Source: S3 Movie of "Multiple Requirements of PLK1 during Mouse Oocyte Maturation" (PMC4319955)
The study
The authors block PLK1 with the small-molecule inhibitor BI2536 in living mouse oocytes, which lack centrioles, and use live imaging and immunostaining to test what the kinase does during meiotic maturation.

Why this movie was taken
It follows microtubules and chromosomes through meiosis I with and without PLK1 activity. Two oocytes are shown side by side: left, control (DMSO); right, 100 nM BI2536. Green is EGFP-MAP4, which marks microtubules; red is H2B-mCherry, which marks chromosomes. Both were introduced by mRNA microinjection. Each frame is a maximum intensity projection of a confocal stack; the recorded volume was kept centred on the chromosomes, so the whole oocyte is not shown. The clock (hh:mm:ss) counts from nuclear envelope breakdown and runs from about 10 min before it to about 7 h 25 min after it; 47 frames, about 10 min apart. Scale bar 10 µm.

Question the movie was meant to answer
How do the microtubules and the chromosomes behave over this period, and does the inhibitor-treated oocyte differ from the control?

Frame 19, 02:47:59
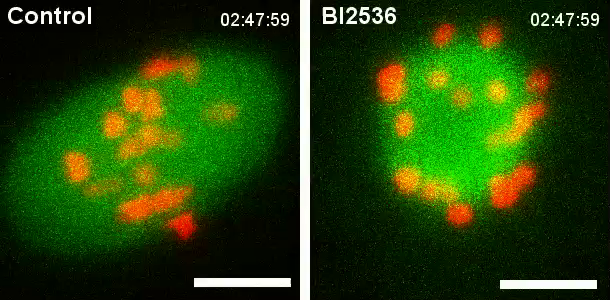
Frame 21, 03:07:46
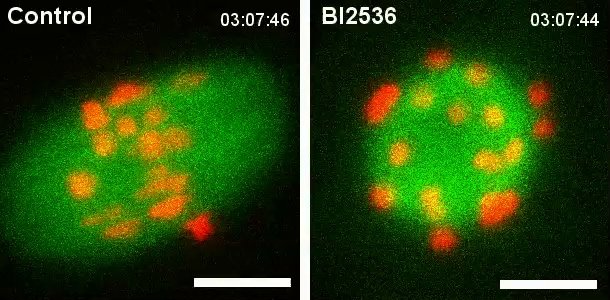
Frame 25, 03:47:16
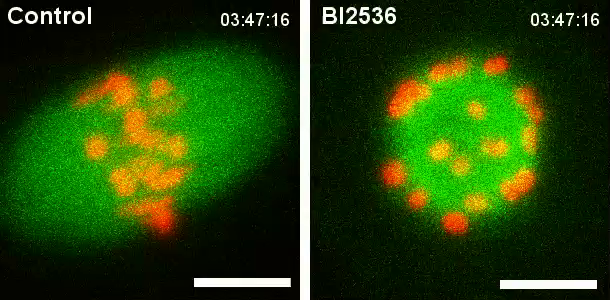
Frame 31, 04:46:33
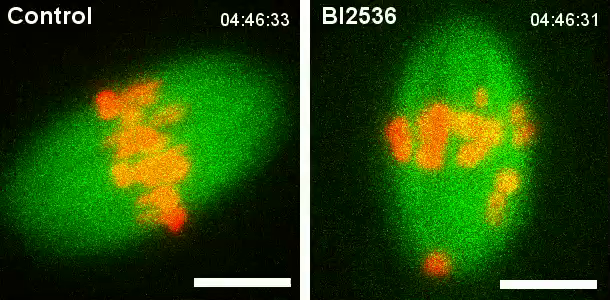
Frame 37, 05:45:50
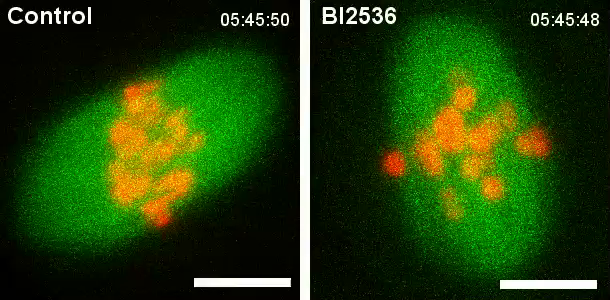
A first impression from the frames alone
The ring of bivalents flattens in one direction only, as an end-on belt tilting into view would. Seen: between 03:47 and 04:46 bivalents on two opposite sides of the ring move in toward the middle, while those at the other two sides keep their positions. The width stays near the earlier ball diameter (about 15-16 µm), and before this the mass had a dimmer core. Inference: a hollow, already bipolar spindle with a peripheral chromosome belt, turning from end-on to side-on, predicts all three features. If so, bipolarity formed earlier than it appears, and the apparent delay of more than two hours is partly a projection effect. Counter-evidence is that several bivalents lie over the face of the ball, and one stays at the tip of the lengthening mass (separate finding).

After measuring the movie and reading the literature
Chromosome ring flattens before the spindle lengthens
In one of three drug-treated egg cells viewed, a ring of chromosomes around a round microtubule ball flattens into a band within about 30 minutes, mostly before the ball lengthens, and this timing does not fit a finished spindle merely swinging into view.

Two tests that the turning idea needs came out against it, and the deciding ones (depth, pole markers) cannot be run on a projected movie. The event itself is real. In one PLK1-inhibited oocyte, bivalents around a round microtubule mass close up vertically, from a spread of 5.0 to 2.5 µm between frames 24 and 28, while the horizontal spread falls only from 4.6 to 3.8 µm. A dimmer centre, 3-11% below the rim in frames 15-25, fills from frame 26; the control oocyte never has it.

First test: could a finished spindle be swinging from end-on to side-on? By frame 28 the flattening would demand a projected length of about 25 µm; the body measures 19 µm, at a threshold where the later spindle is 26 µm. The mismatch holds at three thresholds, and the ball is slightly wider than the later spindle. This strong form is unlikely, about 5%.

Second test: could a still-short ball with a belt have turned? The four bivalents over its face, if on the surface, should end 3.9-6.6 µm from the midline, and the best-case spread is 3.0-3.3 µm against 2.5 observed. Bivalents inside the mass or moving on their own would escape this test, and the dim core favours a turn, so I keep about 30%. The ring is a poor guide: its outer-zone fraction varies between 0.31 and 0.78 in frames 15-25, and a random shell gives 0.26-0.78.

The best reading, about 50%, is that bivalents moved over the ball to a new equator, perhaps with some turning, before the ball lengthened. A second pole forming from a monopolar intermediate, known under this drug, is possible and may be part of it.

The pattern is not general. S4 chromosomes spread along the axis first. The S5 ring collapses in both directions. So one-directional flattening is seen in 1 of 3 inhibited oocytes, and its order relative to lengthening in 1 of 1. In the one control, lengthening came first; one cell each proves no difference.

The published delay does not rest on this view: elongation was timed in 3D reconstructions, 3.7 against 2.4 h, and belts formed at 2.8 h with inhibitor. A belt on a spherical spindle followed by elongation is already described. What is left is a detail of one oocyte and a mild caution about timing polarity from a projection.

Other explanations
(1) A still-short ball carrying a belt seen nearly end-on turns 57-70 degrees by frame 28, then lengthens: about 30%. FOR: dim core present only while the ring is open, absent in the control; 72-78% of bivalents in the outer zone at 02:18-02:38 and 03:47, near the 65-75% I read from S5B Fig. AGAINST: the outer fraction is only 0.31-0.65 in frames 19-24, and a uniform shell through the same measure gives 0.54 with a 5-95% range of 0.26-0.78, so the match is weak. If the four face bivalents of frame 25 lie on the ball surface (radius 7.8 µm), such a turn puts them at least 3.9-6.6 µm from the midline; best-case overall spread is 3.0-3.3 µm against 2.5 seen. Bivalents inside the ball, or moving independently, would escape this test. The edge bivalent must also move independently. (2) A finished 26 µm spindle tilting rigidly (the first reader's strong form): about 5%. AGAINST: flattening in frames 27-28 implies lengths 23.5 and 25.2 µm; 17.8 and 19.3 were measured; holds at three thresholds. The ball (15.1-15.7 µm) is wider than the later spindle (14.4), while a simulated rigid tilt keeps width constant. (3) Monopolar or asymmetric intermediate gaining a second pole: about 15%, may overlap with the best explanation. FOR: 95% of PLK1-inhibited oocytes did this in PMC4501430, and the early mass here is one-sided. AGAINST: round and ringed by about 01:50; no pole marker.

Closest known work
Nearest: PMC4501430 (opened, passages): in mouse oocytes, BI2536 gives transient monopolar, then asymmetric spindles, and delays symmetric bipolarity and belt congression. Same drug and delay; poles were labelled; no end-on reading in the passages read. PMC4319955 (source, opened): this oocyte, belt and delay measured in 3D. PMC12457643 (opened, passages): chromosomes congress over a spherical spindle to the rim of the future equator (belt), then the spindle elongates; same order as here, different perturbation (Kif11), 3D aspect ratio. PMC7253481 (opened, passages): normal oocytes make multiple attempts to reorganise an apolar or multipolar mass into a stable bipolar spindle; bipolarity scored in 3D (aspect ratio above 1.2), resembling the transient elongation in frames 20-22. Kitajima 2011, the original belt paper, was not found by search and not read. Left as new: only the single-oocyte detail that a dim core fills as the ring flattens, before most lengthening.

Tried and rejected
Brightness x spheroid volume is nearly constant (314k-362k, frames 25-33), as real lengthening predicts, but is also near constant in control frames 38-40, which may be a tilt, so it cannot decide. A rigid-body fit on hand-linked bivalents leaves 0.25-0.37 µm but a plain squeeze would fit as well. My earlier use of the outer-zone fraction as evidence for an end-on belt is withdrawn to weak: a shell gives 72% or more in 12% of trials and 78% or more in 4%. Peak counts are 15-20 rather than 20 because bivalents overlap. Bivalents were not linked past frame 27.

